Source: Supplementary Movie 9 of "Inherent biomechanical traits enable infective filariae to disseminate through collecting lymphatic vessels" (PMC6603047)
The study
The authors inject fluorescently labelled infective third-stage (L3) larvae of the rodent filarial nematode Litomosoides sigmodontis into mouse skin and image how they behave in the tissue and around its vessels.

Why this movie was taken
It is part of the intravital description of larval movement in the skin. A female BALB/c mouse is anaesthetised, and the dorsal dermis of the ear is exposed from its inner side by removing ventral skin and cartilage. Larvae are injected near the ear tip, outside the exposed area. Green is collagen IV (antibody staining, Alexa 488), which marks basement membranes, including those of blood vessels and lymphatic collectors. Red is TRITC, the dye on the larvae. Single field, fluorescence stereomicroscope. The printed clock runs from 0 to about 23 min 49 s over 71 frames, roughly 20 s apart if evenly spaced. Scale bar 250 µm.

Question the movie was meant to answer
Does a labelled larva move through this region of skin, and if so along what path, in what direction, how fast and how steadily, relative to the collagen IV-stained structures?

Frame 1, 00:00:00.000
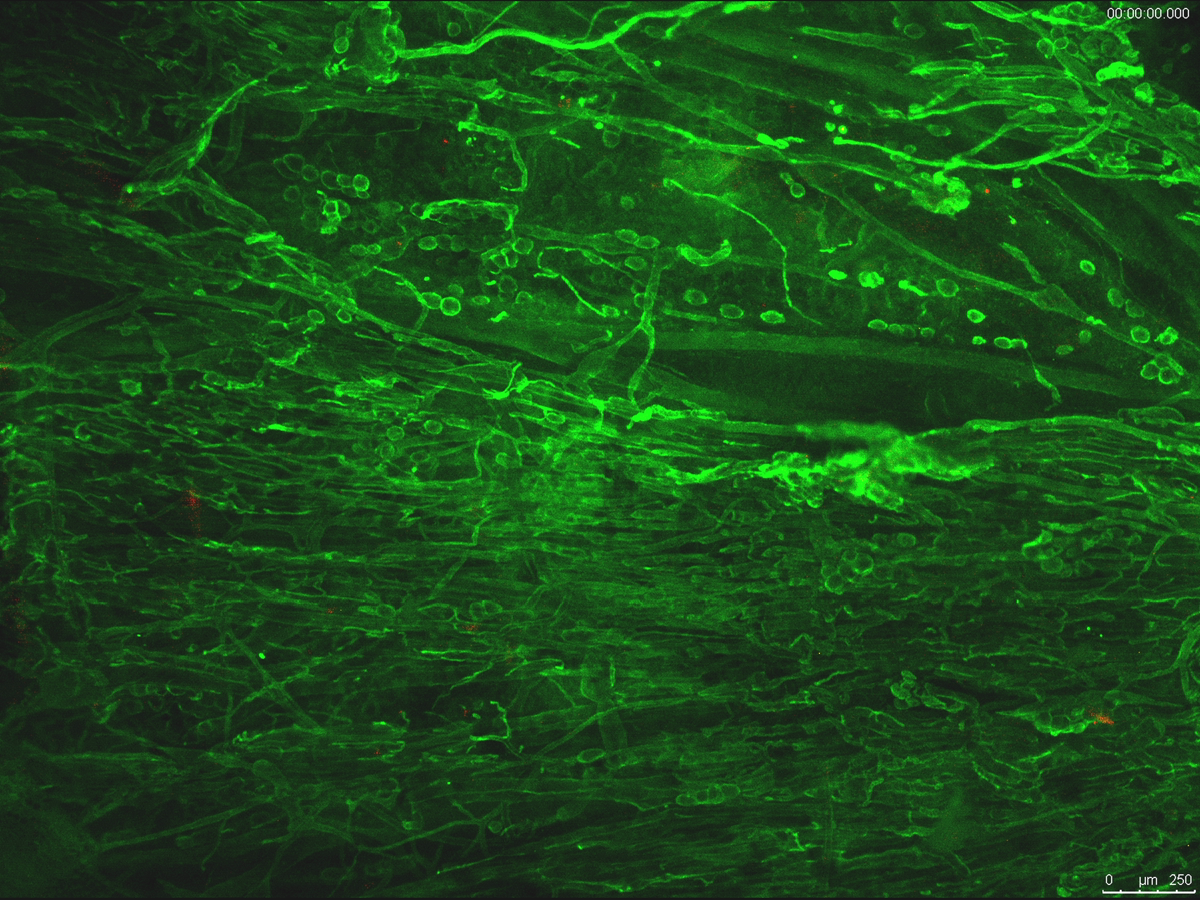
This is living mouse ear dermis, laid bare from its inner side, with collagen IV antibody outlining the basement membranes a migrating larva would have to cross or follow. Thin branching strands are probably capillaries and small vessels, while the rings about 50 µm across, single or in rows, are most likely adipocytes, each wrapped in its own basement membrane. Below them lie closely packed parallel fibres, perhaps muscle with its capillaries. Between the fat cells and these fibres runs a wide, faintly outlined, dark-centred band, which could be the lumen of a large vessel such as a lymphatic collector, though collagen IV alone cannot separate lymphatic from vein.

In natural infection, a mite leaves L3 larvae in the skin, and they must travel from there to the pleural cavity; other work implicates the lymphatics. The experiment asks whether a larva injected near the ear tip reaches this region, and whether it then pushes through matrix or follows a vessel.

At time zero no larva is recognisable. A filarial L3 is a slender worm, usually most of a millimetre long, so it should stand out in this roughly 3 mm field. The TRITC signal is limited to scattered specks and small patches, probably shed dye, debris or autofluorescence.

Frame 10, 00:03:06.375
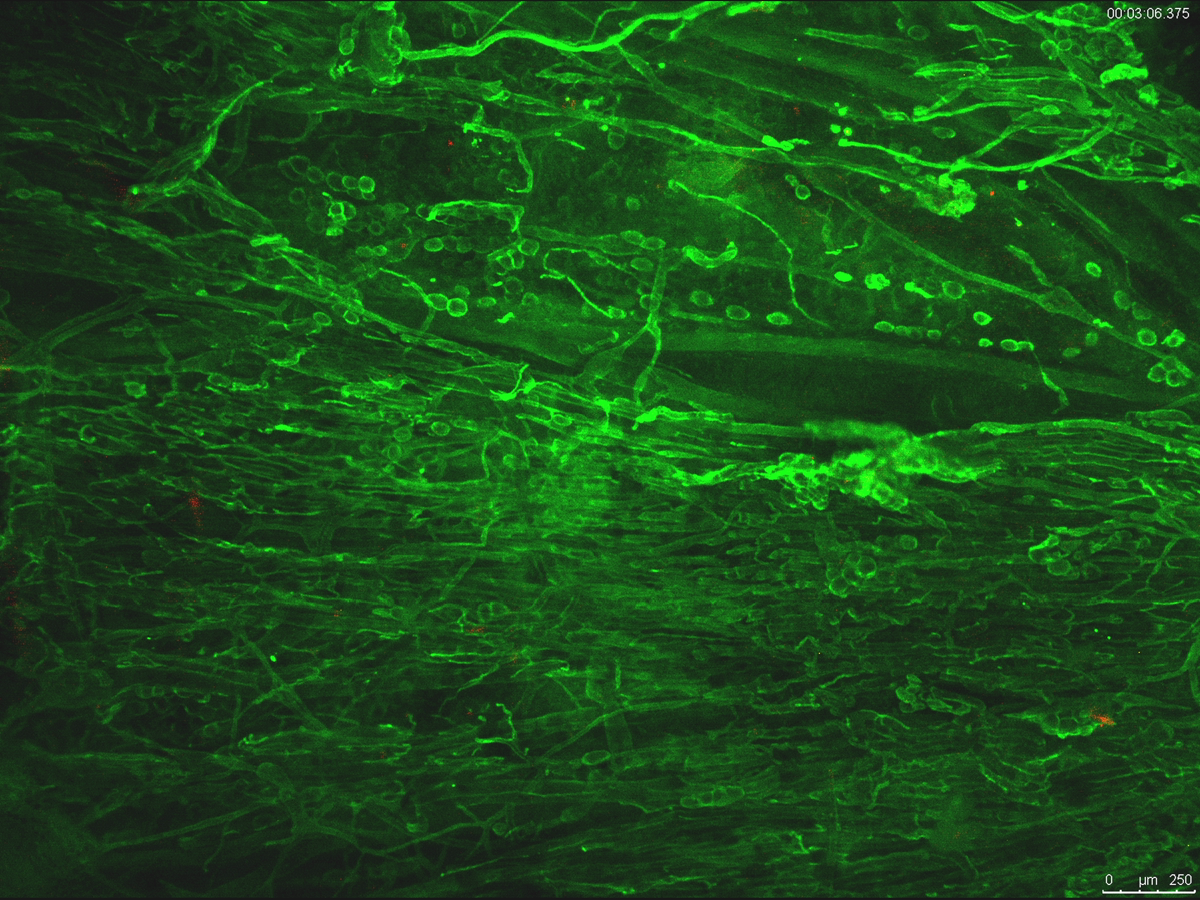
A TRITC-labelled body shows up inside the dark-centred band and is gone again, most likely a larva passing along a vessel lumen. At 1 min 2 s it lies where the dark centre is about 0.18 mm wide, just beyond two short facing arcs of collagen IV that look like valve leaflets. In this ear preparation both veins and collecting lymphatics carry bicuspid valves (PMC3581585), so the arcs strengthen the vessel reading without saying which kind it is. By 1 min 23 s the body has gone, and the basement membranes show no new gap or bulge.

A blurred, compact body also appears at 41 s, about half a millimetre short of the band's narrow end and roughly in line with it. If both are one worm, it covered about 1.8 mm in 21 s, near 85 µm/s. That would be hard to sustain by pushing through dense matrix, but it fits carriage by lymph, reported at about 50 to 100 µm/s on average in mouse hindlimb vessels (PMC4932526). Nothing joins the two sightings, so they could be different worms.

The body in the band forms three similar scallops about 50 µm apart, perhaps one segment recorded repeatedly as the worm moved during image capture, so it is weak evidence of undulation. Each body spans under 0.2 mm, against 750 to 800 µm for a whole L3 (PMC5438187), so the worm was coiled or only partly caught. No worm is recognisable at 3 min 6 s.

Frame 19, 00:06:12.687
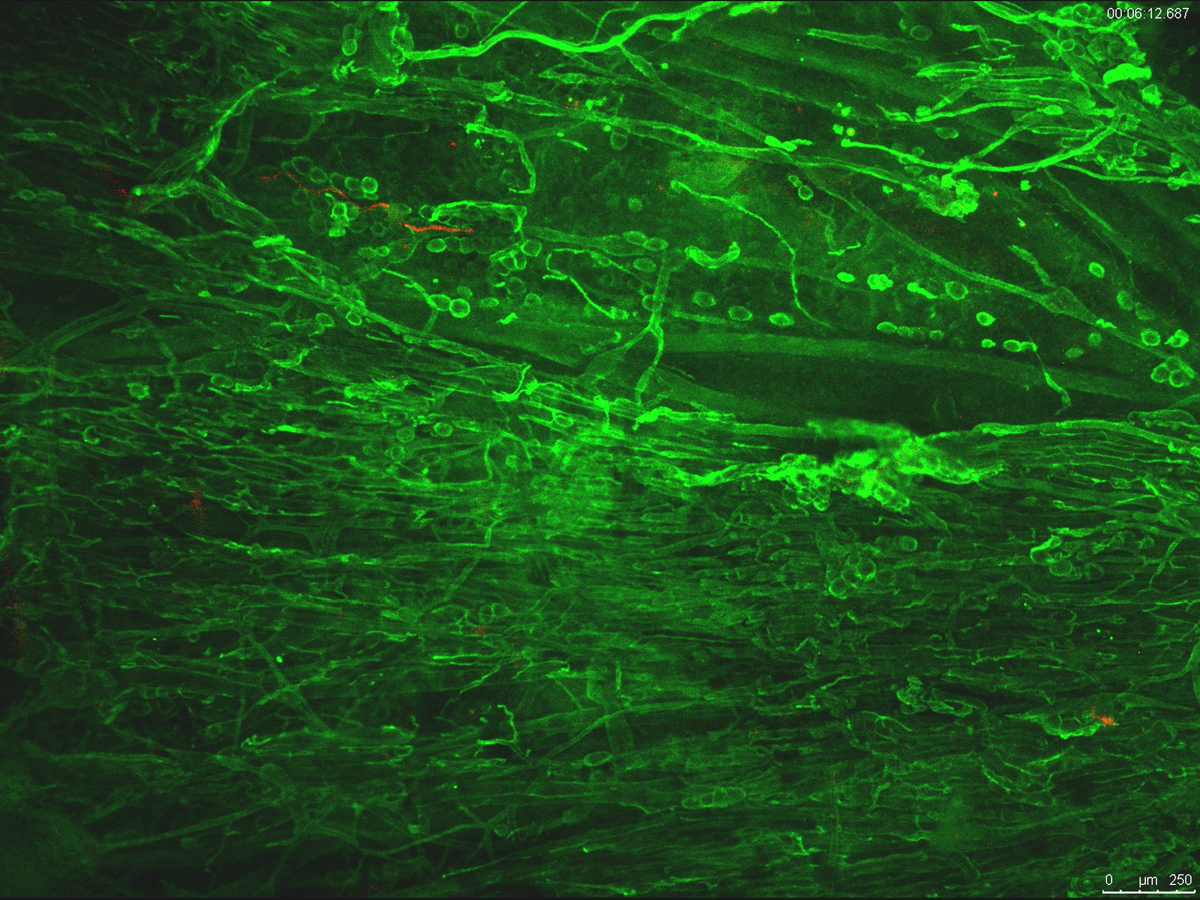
A larva now works its way through the fat-cell layer, outside the dark-centred band, arriving fast and then stalling. It is absent at 4 min 8 s, yet at 4 min 29 s a worm about 0.7 mm long already lies across the forked vessel. In those 21 s it either rose from deeper tissue or came in from beyond the field at more than 35 µm/s. Its TRITC signal drops sharply at the vessel and stays faint just past it, so the front half has probably dived beneath the fork. By 4 min 50 s its front has gained about 0.29 mm (14 µm/s) and its rear nearly 0.5 mm (over 20 µm/s), and the brightened, wavy body winds past the ringed cells.

The front then gains about 0.21 mm in 21 s, near 10 µm/s, but only some 45 µm over the next minute, while the rear stays in waves. Signal now spans about 0.6 mm, as expected of a largely uncoiled L3, with gaps where it probably dips out of focus or beneath cells.

Surge then slowdown suggests undulating between adipocytes, with looser matrix giving way to resistance, though an unseen vessel remains possible. The collagen IV outlines of the forked vessel and fat cells stay intact. This pace makes the earlier 85 µm/s doubtful as crawling: those bodies may have been two worms, or one carried by flow.

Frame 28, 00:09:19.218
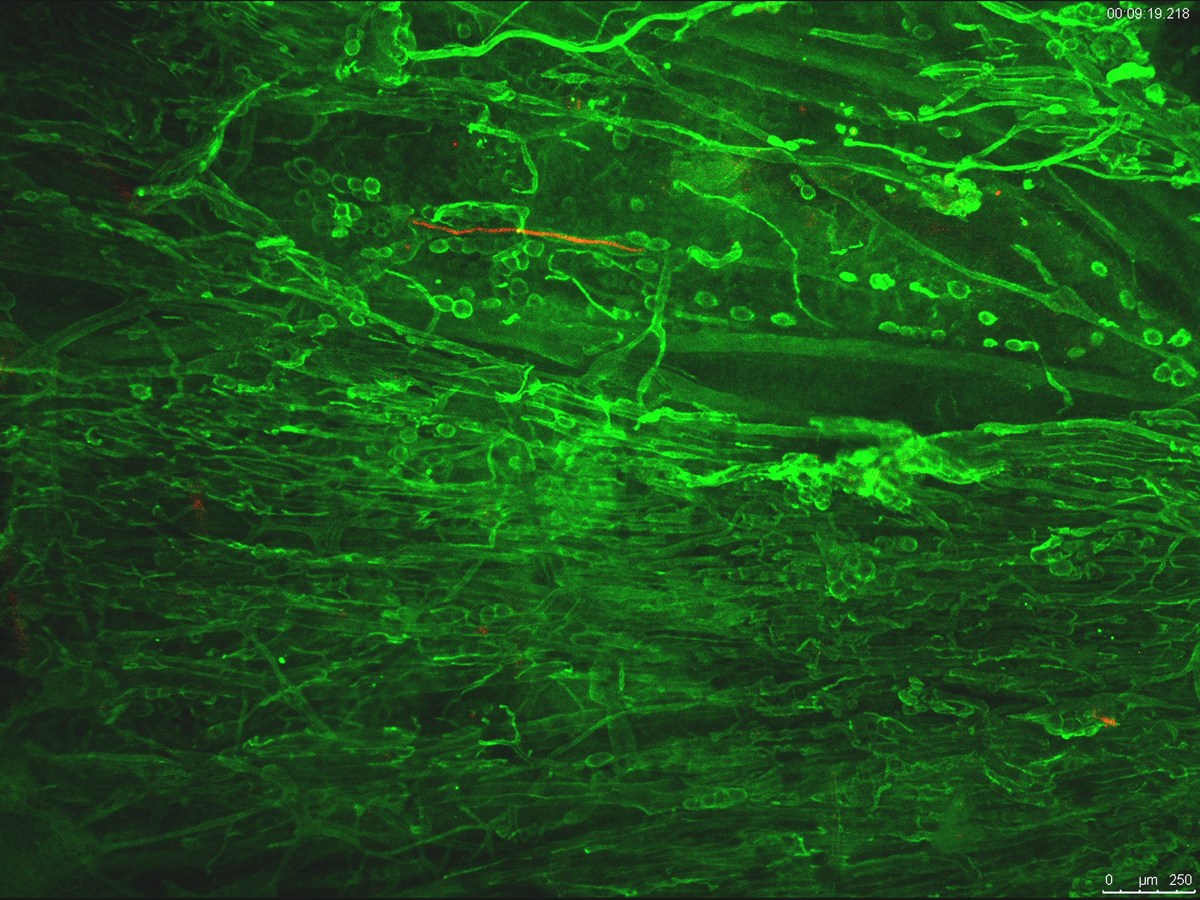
The larva has broken out of its stall and pushed forward between the fat cells, advancing in bursts. Its front barely moves until about 7 min 56 s, while the body partly straightens. By 8 min 17 s the TRITC-bright front has drawn back roughly 0.16 mm, the body is thrown into tight waves and the tail is coiled into a loop beside an adipocyte; the loop is still there at 8 min 38 s as the forebody straightens. The worm then extends past its old limit, gaining about 0.30 mm by 8 min 58 s (7 µm/s) and another 0.30 mm in the last 21 s (15 µm/s). Net progress is near 0.5 mm, about 2.5 µm/s.

The whole worm, now nearly straight and about 0.65 mm long, has left its former site, so the faint signal behind it earlier was its rear, not shed dye.

Nematodes bend and extend using longitudinal muscle against a pressurised body cavity; here the larva probably backed off, braced its looped tail and bends against neighbouring tissue and found an easier path. The straight run suggests a tissue plane or unstained channel. It overlaps the looped vessel without visibly distorting its collagen IV outline, so crossing above or below is likelier than breaching it.

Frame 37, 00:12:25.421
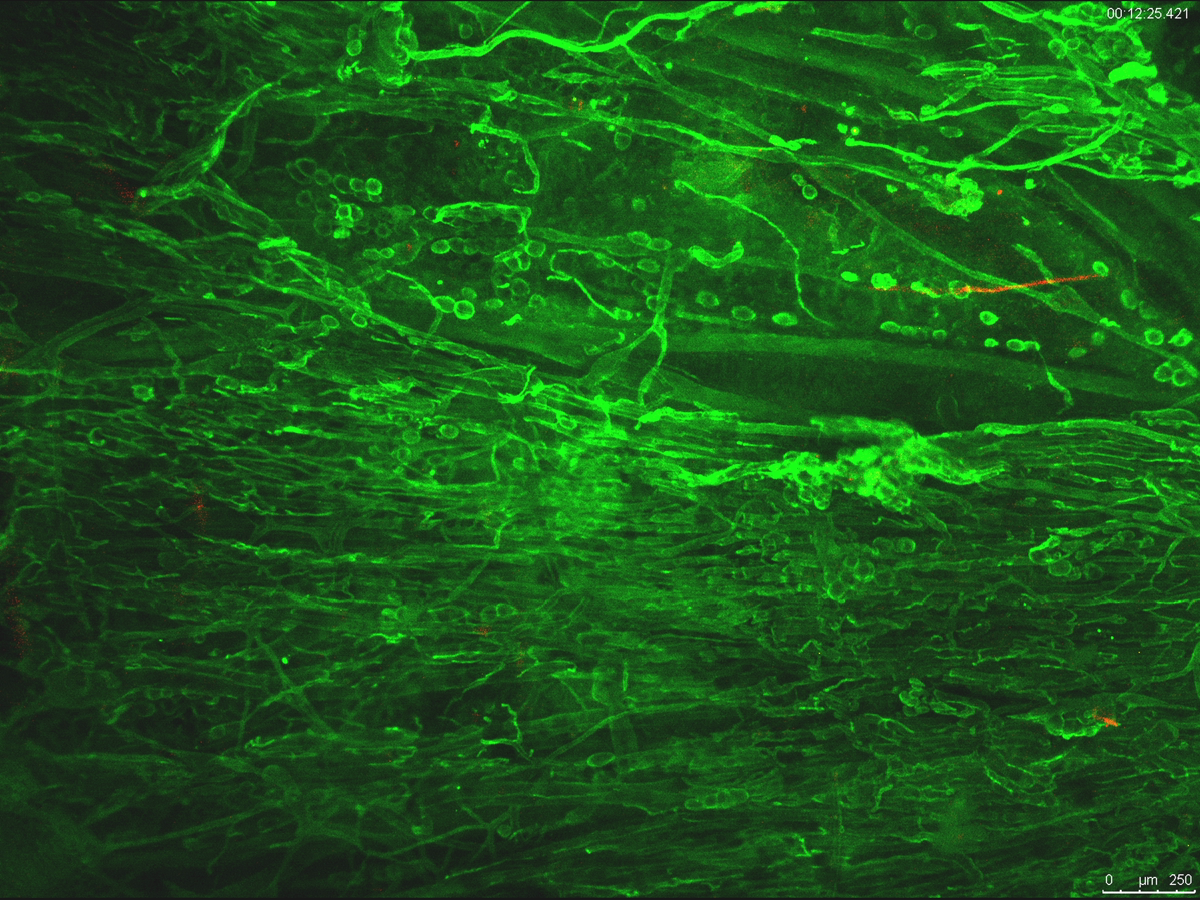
The larva now makes its longest run through the fat-cell layer, alternating extensions with bending, and then slows almost to a stop. Its TRITC-bright front gains about 0.5 mm in the first 20 s (24 µm/s) and 0.2 mm in the next (10 µm/s), then holds still from about 10 min to 10 min 41 s while the body shortens into waves. At 11 min 3 s the midbody is coiled around one adipocyte and the front is moving again (7 µm/s). It then surges at about 14 µm/s as the body straightens, with the tail hooked around that same cell at 11 min 23 s. From 11 min 44 s it gains only some 65 µm, its front reaching another adipocyte. Net progress is about 1.3 mm, near 7 µm/s, against 2.5 µm/s before.

Coiling around a cell just before a surge fits a worm that braces on its neighbours and then straightens forward, although the adipocyte is not visibly displaced. It keeps its general heading along the adipocyte row, roughly parallel to the dark-centred band, so loose perivascular matrix probably guides it. The wide bends argue against a narrow tube, though not a larger unstained channel. It crosses a thin strand and then an oblique vessel without deflecting or visibly breaking their collagen IV outlines, so it probably passes above or below them.

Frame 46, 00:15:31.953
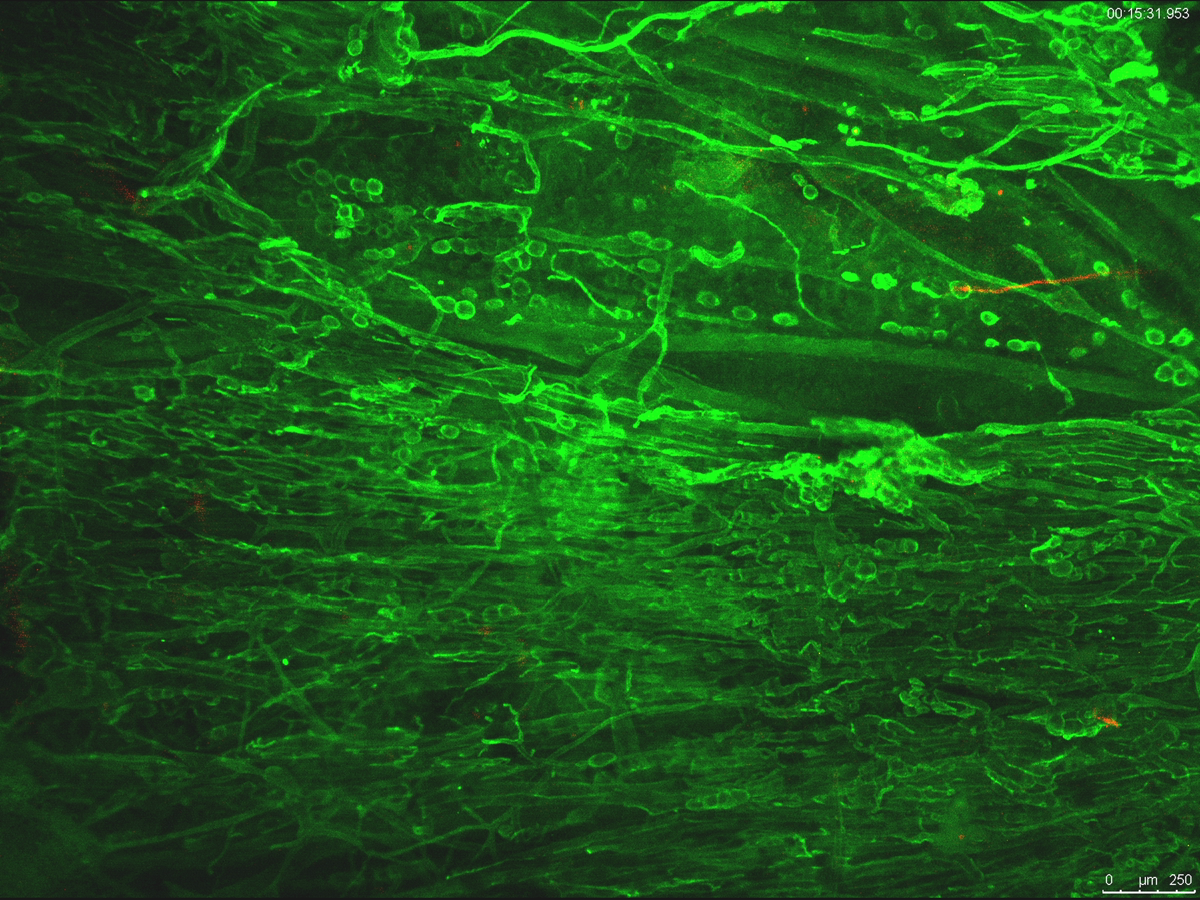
The larva advances a little further past the adipocyte that its front had reached, then stops. The faint front gains about 0.1 mm by 13 min 27 s and nothing visible after that, a mean near 0.5 µm/s compared with 7 µm/s before. The rear follows over much the same time: it moves up about 0.2 mm by 13 min 48 s, leaving the visible worm between 0.5 and 0.6 mm long instead of 0.65 to 0.7 mm. The rear may have been drawn forward or dipped out of focus.

The bright midbody keeps almost the same gently curved line between two adipocytes, without the tight waves that preceded earlier surges. The larva is therefore probably easing along a path its head has already opened, then held by neighbouring cells or matrix, though pausing without any obstacle is also possible. Its dimmer front has probably gone deeper. It fades just past a thin collagen IV strand that edges a dark, faintly outlined strip, possibly the wall of a thin-walled vessel, so the front may be pressed against or under it. The outlines of the adipocyte, the oblique vessel and this strand show no visible distortion or break, so entry is not shown.

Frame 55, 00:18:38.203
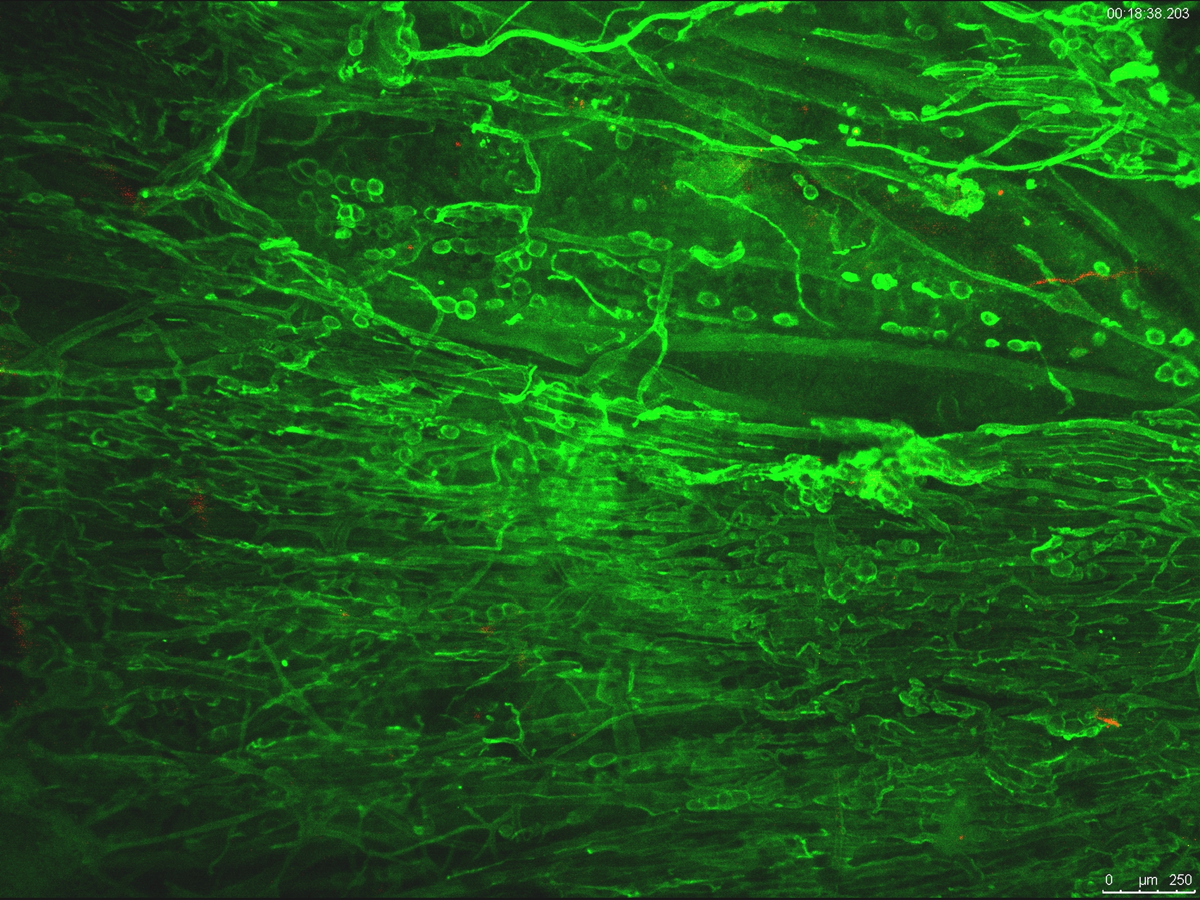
The larva draws its rear forward while its front adds nothing visible, so it is probably slipping deeper or bunching behind a held head. The rear TRITC signal hardly moves at first, then advances about 0.2 mm after 16 min 34 s, near 1.5 µm/s, and now reaches the oblique vessel. The visible worm shrinks from about 0.55 to 0.35 mm and dims, whereas the stationary TRITC patch among the parallel fibres stays bright, so general bleaching is unlikely. An L3 is 750 to 800 µm long (PMC5438187), so about half the worm is now folded or hidden, probably below the focal plane.

The rear half is already thrown into waves at about 15 min 53 s, and small kinks run along the body from about 17 min 15 s. Part of the shortening may therefore be bunching, like that before earlier surges, but no surge has followed yet. Its hidden front could be in deeper matrix or a faintly stained vessel; the intact collagen IV outlines of the adipocyte and oblique vessel give no sign of a breach.

